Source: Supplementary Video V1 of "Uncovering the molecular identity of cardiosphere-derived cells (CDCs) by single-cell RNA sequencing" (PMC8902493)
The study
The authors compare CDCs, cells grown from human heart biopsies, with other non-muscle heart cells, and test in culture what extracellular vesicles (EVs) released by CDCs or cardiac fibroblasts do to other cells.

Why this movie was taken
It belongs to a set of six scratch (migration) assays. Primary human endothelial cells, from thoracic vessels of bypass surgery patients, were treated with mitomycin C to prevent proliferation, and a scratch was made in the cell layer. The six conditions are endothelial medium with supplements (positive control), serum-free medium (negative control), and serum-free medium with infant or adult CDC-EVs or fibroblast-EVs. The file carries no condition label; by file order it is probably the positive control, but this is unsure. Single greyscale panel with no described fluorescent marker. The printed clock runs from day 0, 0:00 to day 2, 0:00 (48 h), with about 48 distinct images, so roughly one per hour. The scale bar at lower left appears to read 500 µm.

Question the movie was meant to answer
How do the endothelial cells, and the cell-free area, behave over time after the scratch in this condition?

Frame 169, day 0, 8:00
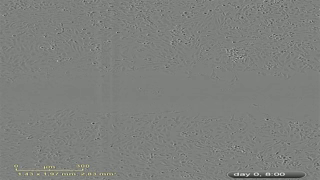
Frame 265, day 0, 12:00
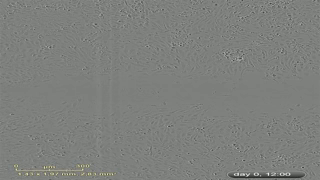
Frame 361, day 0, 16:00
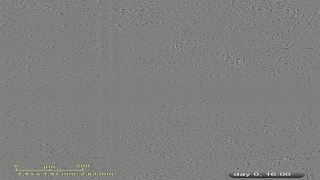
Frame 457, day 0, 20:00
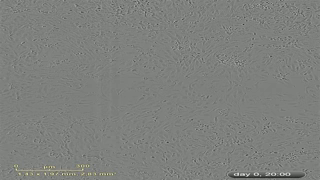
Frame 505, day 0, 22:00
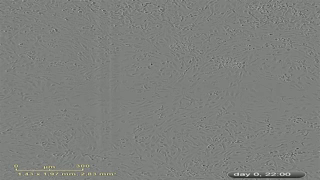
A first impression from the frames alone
A small compact cluster rides at the wound margin for about a day, slides along it more than across it, and borders the last pocket to fill. From about 7-8 h a small high-contrast cluster appears at the margin and can be followed in most hourly images to about day 1, 7:00. Between 12 h and day 1, 7:00 it seems to shift roughly 100 µm along the wound but advances less than that across it, while fronts elsewhere meet. The smooth pocket that closes last lies just ahead of and beside it. The notes do not single it out. Inference: a cohesive or poorly spread edge cluster may hold back its stretch of front and cause the late pocket. Alternatively, poor matrix there causes both.

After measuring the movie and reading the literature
Small edge cluster beside a late-filling wound patch
In one closing scratch in a layer of human blood-vessel cells, a small knot of cells sits at the wound edge above a patch that fills late, but the opposite edge is late there too, so this single case does not show that the knot holds the edge back, and its reported sideways slide was exaggerated by a stretched picture.

Cause first: whether the cluster holds the front back cannot be tested here. There is one cluster, one late patch and one closing well; no cluster was removed and no matrix stained.

The movie is the endothelial positive control by file order and the supplement's V1-V6 list. A compact group of cells does sit at the upper wound margin, right of a larger dense clump. Its texture can be followed from about 9 to 31 h, but hour-to-hour similarity beats random patches at only 5 of 23 steps, mainly at 17-21 h. It grows from a few dark cells to a rosette, and cells may be replaced, especially after 25 h.

"Slides along more than across" rests on a misread scale. The bar is 300 µm, which reproduces the printed 1.43 mm width, and the paper shows upright fields, so the movie is squashed about 2.4-fold across the wound. Corrected, the cluster moved 107 µm along and 77 µm across between 12 and 31 h, not 180 and 52. Its advance equals the upper-side median, and 31% of 98 tracked features went as far sideways. A modest bias remains.

The late patch is seen. Upper columns 270-285 fill at 23 h or later at three of four thresholds, when at most 1 of 14 other columns outside the light band is as late; at the lowest threshold this fails for one of the two columns. The smooth patch at 30-33 h is a different place, which gained texture and then lost it.

Against a braking cluster: the opposite side is also late at three of four thresholds; 7 of the 10 strongest upper texture peaks fill at 2-18 h, and the other 3 are this one site; contrast did not predict late filling on 6 margins of 4 other wells. Against my own reading: lower-side lateness disappears at the lowest threshold, upper and lower lateness correlate only at the highest, and two lower-margin clumps also flank the patch. The lower margin of this well shows a weak link in the braking direction (rho -0.23), and the front under the cluster is truly slow.

The paper measures whole-field area and shows this condition closed at 24 h; Fig. 5, S12 and S14 mark no local delay. The nearest paper opened, PMC5990758, reports persistent density patches and density-dependent speed in non-dividing sheets. I read this as ordinary local heterogeneity, about 55%, n = 1.

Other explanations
1. The cluster holds back its stretch of front, about 20%. For: upper arrival at rows 70-78 is early (4-5 h), yet rows 86-94 fill only at 25-26 h, against 8 to 17 h at column 190 and 8 to 16 h at column 310; the reader's equal-speed refuter is not met. The lower margin of the same well shows a weak negative link (rho -0.23, circular-shift rank 0.03), and clumps lie on both sides of the patch. Against: of the 10 strongest upper-margin texture peaks, 3 have late filling ahead (26 h) but all 3 are at this one site (x 273-276); the other 7, including the strongest, fill at 2-18 h. On the lower margin the two strongest fill early (9, 13 h) and 3 of 10 fill at 20-24 h, one of them by the light band. Edge contrast does not predict later filling on the upper margin (rho -0.09, rank 0.31) or on 6 margins of 4 other wells (+0.27, +0.27, +0.14, +0.01, -0.12, +0.58).
2. Poor or damaged matrix causes both cluster and patch, about 20%. For: late from both sides at three of four thresholds. Against: the cluster drifts away; no matrix imaged. This differs from the best reading only in naming an unseen cause.
3. Detection or compression artefact for the whole finding, about 5%. For: 320x180 compressed video, flat cells barely visible, threshold dependence, light band, patch re-smooths. Against: visible by eye in many hourly images.
Separate question: replacement of cells within the cluster after about 25 h is about 50% likely.

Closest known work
Nearest: PMC5990758 (passages opened): mitomycin-treated MDCK sheets; velocity depends on local density, and density patches about 200 µm across persist because cells do not mix. Same: local crowding persists in a non-dividing migrating sheet. Differs: epithelial strips, not a scratch. Left as new: only one endothelial edge cluster next to one late patch, cause untested.
PMC8064576 (passages opened): pulmonary endothelial scratch; cells with prominent lamellipodia advance faster and closure speed is heterogeneous. No compact clusters in the passages read.
PMC4799373 (passages opened): single fibroblasts move tangentially at a 3D wound edge. Differs: 3D stroma, not a group.
PMC10514857 (passages opened): sources of scratch-assay variability, including seeding density.
PMC8918985, PMC7954790, PMC4309897 (abstracts only): heterogeneous adhesion and gap closure.

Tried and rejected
First-edge front tracing was noisy because stray cells and the light band cross the threshold; replaced by arrival maps and window traces. Autocorrelation test of pixel stretch was resolution-limited; the stretch rests on printed dimensions, bar length and Fig. 5G. Ensemble flow had correlations of only 0.05-0.27, so no claim that the cluster moves with the sheet. Edge contrast versus filling was not run on MOESM7 or the lower margins of MOESM5-6, which are incomplete. MOESM7 contains bright persistent clumps in and beside the gap; the well is sparse, so not counted as a repeat. An earlier draft treated two-sided lateness as firm; a check shows it depends on threshold and that clumps lie on both sides. Each image is held for 24 file frames; one image per hour was used.

